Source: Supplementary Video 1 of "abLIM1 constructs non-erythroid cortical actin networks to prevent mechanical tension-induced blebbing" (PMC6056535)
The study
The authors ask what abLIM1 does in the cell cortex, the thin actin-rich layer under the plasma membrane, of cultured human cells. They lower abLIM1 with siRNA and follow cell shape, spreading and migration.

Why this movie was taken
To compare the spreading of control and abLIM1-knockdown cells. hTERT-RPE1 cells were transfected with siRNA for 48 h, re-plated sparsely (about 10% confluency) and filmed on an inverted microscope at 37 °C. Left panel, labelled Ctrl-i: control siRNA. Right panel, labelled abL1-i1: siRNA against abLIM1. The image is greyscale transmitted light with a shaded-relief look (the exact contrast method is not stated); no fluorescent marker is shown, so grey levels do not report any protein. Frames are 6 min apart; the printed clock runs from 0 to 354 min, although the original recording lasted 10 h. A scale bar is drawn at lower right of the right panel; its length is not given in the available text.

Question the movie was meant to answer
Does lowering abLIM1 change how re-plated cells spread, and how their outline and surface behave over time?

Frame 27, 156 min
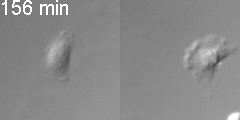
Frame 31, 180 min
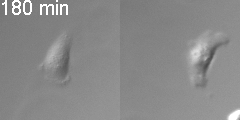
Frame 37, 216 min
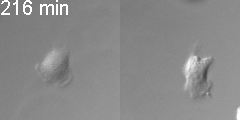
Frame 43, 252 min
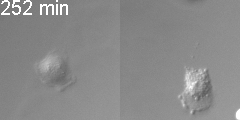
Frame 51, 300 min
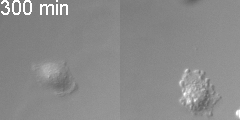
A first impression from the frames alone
A belt of small round beads appears at the body-lamella border one frame before knobs cover the whole body. At 222 min, with most of the body fairly smooth, small round beads gather where the thick body meets the flat lamella. At 228 min knobs cover body and rear while the lamella ahead of this belt stays mostly smooth. Similar beads lie near this border at 252, 330, 348 and 354 min, even when most edge knobs are gone. Inference: this transition between two actin networks may be where the membrane detaches first, so blebbing starts there and spreads. The beads could instead be vesicles, such as macropinosomes delivered by ruffles. In that case part of the knobbed texture would be internal and not a surface effect.

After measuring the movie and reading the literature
Front-border dots not shown to start blebbing
In one abLIM1-depleted cell, tiny dots do sit where the thick body meets the flat front, but knobs had already covered the cell in an earlier episode, the dots were not significantly denser there before any of three outbreaks, and frames six minutes apart cannot show where blebbing starts.

The tests that would settle this cannot be run here: frames every few seconds through an outbreak, and a membrane or dextran label for the dots. What follows concerns one knockdown cell and three outbreaks.

When abLIM1 is lowered, the cell breaks out in blebs, then smooths again. The first reader saw dots along the border between thick body and flat front at 222 min, knobs over the body at 228 min, and inferred that the membrane comes loose first at that border.

The dots are real: seven bright spots above six times noise in the border box, none in an empty box, each about 1.2 um wide, near the limit of this small movie. At 228 min the body and rear are indeed knobby and the front nearly clear.

The order is not supported. Knobs already covered rear and body at 204 min, a frame the reader was not shown and which the authors print as a blebbing stage (Fig. 2b). Before three outbreaks (204, 228, 246 min) the border was significantly denser in spots than the body in none: 0 against 2.1, 4.1 against 4.4, and 4.5 against 2.8 per 100 px. Some numbers lean the other way: the third pair, and at a strict threshold the 222-min border against the lamella (4.1 against 1.1, p 0.10). The first frame is also softer, and small counts have little power. Sampling is the stronger objection: in the 10-s movie (one cell) edge texture loses correlation within about 60 s, while these frames are 360 s apart. Dots that are blebs would be gone before the next frame (inference).

What the dots are is untested. Their shading is reversed at 222 and 246 min (3 of 14 and 2 of 13 bump-like, against 0.76 in the body), and injected objects show that the measure works; that would fit fluid vesicles. But small box shifts weaken or remove it, late frames are bump-like, and pooled border dots do not differ from random places (p 0.15). SEM and fixed membrane images show real blebs over the dome and around the nucleus (Fig. 2d; Supp. Fig. 3a).

The nearest paper is the source itself, which reports puffs all over the cell, sudden outbreaks and cycles. Regional control of blebs by vimentin and by curvature and talin is known. What remains is a minor texture of unknown identity in one cell, and a time order made by missing frames and slow sampling.

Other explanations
(1) Internal vesicles, including macropinosomes; untested by dye. For: bump-like shading in only 3 of 14 border extrema at frame 38 (p 0.057) and 2 of 13 at frame 42 (p 0.022), against 0.76 of body extrema; injected bumps read 0.68-0.84, injected pits 0.17-0.21; simulated crowded bumps did not read so low. MOESM2 shows internal farnesyl-GFP bodies round the centre, where texture persists (0.81 at 60 s). Against: 3-px box shifts weaken or remove it (frame 38: 4/13, 5/10; frame 42: 5/12, 3/12); no multiple-test correction; frames 39, 40, 43 neutral with bright and dark extrema pooled (frame 43 bright spots alone are mostly reversed); frames 56, 59, 60 bump-like (0.58-0.69); pooled border 0.53, not different from random (p 0.15).
(2) Small dorsal blebs. For: SEM Fig. 2d shows blebs of many sizes on the dome and a mostly bare lamella; Supp. Fig. 3a shows membrane rings over the knockdown cell including around the nucleus. Against: shading at frames 38 and 42.
(3) Initiation at the junction of two actin networks. For: border dots before 2 of 3 outbreaks. Against: no significant excess over the body in any of 3, knobs at 204 min, sampling. About 0.07.
(4) Noise or compression: rejected, empty boxes give 0 above 6x noise. Focus changes do affect visibility (frame 34 sharpness 4.2).
(5) The same dots persisting from frame 38 to 39: correlation 0.54 against 0.45 for an unrelated frame; not shown.

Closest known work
Nearest: PMC6056535 (source, opened): same cell and episodes, blebs over the whole surface. Left as new: only a description of fine dots at the body-lamella border in this one cell, of unknown identity.
PMC10778383 (opened in passages): HT1080 blebs favour edges poor in vimentin. Same: regional control of blebs in spread cells. Differs: edge blebs, CK-666, no border belt.
PMC5532237 (opened in passages): Dictyostelium blebs favour concave, low-talin regions; the foot of the body is concave in profile (inference). Differs: amoeba, outline geometry.
PMC4807848 (opened in passages): bleb-like protrusions store surface on rounding; no regional onset.
PMC4072770, PMC7028084 (not opened; search result only): reduced Arp2/3 gives bleb-like protrusions or blebbing.
Ten searches (37 among them) gave no report of a border belt that starts blebbing.

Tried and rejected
Whole-cell texture SD did not separate knobby from smooth frames (frame 35 8.4, 36 9.05, 38 8.95, 39 7.5); body-edge shading dominates. The first polarity measure could be biased by shading and was repeated with plane removal, random nulls and injected objects, then with angle, offset and box shifts and crowded simulations: reversal survives angle and offset but not box shifts. Matching dots between frames was mostly no better than with unrelated frames. Border against body and lamella before three outbreaks, at three thresholds: no significant excess; the 10x frame-38 lamella contrast (p 0.10) and the 4x frame-41 body contrast (5.7 against 3.1, p 0.17) lean the reader's way. Zones drawn by hand; one cell; 240 x 120 px.

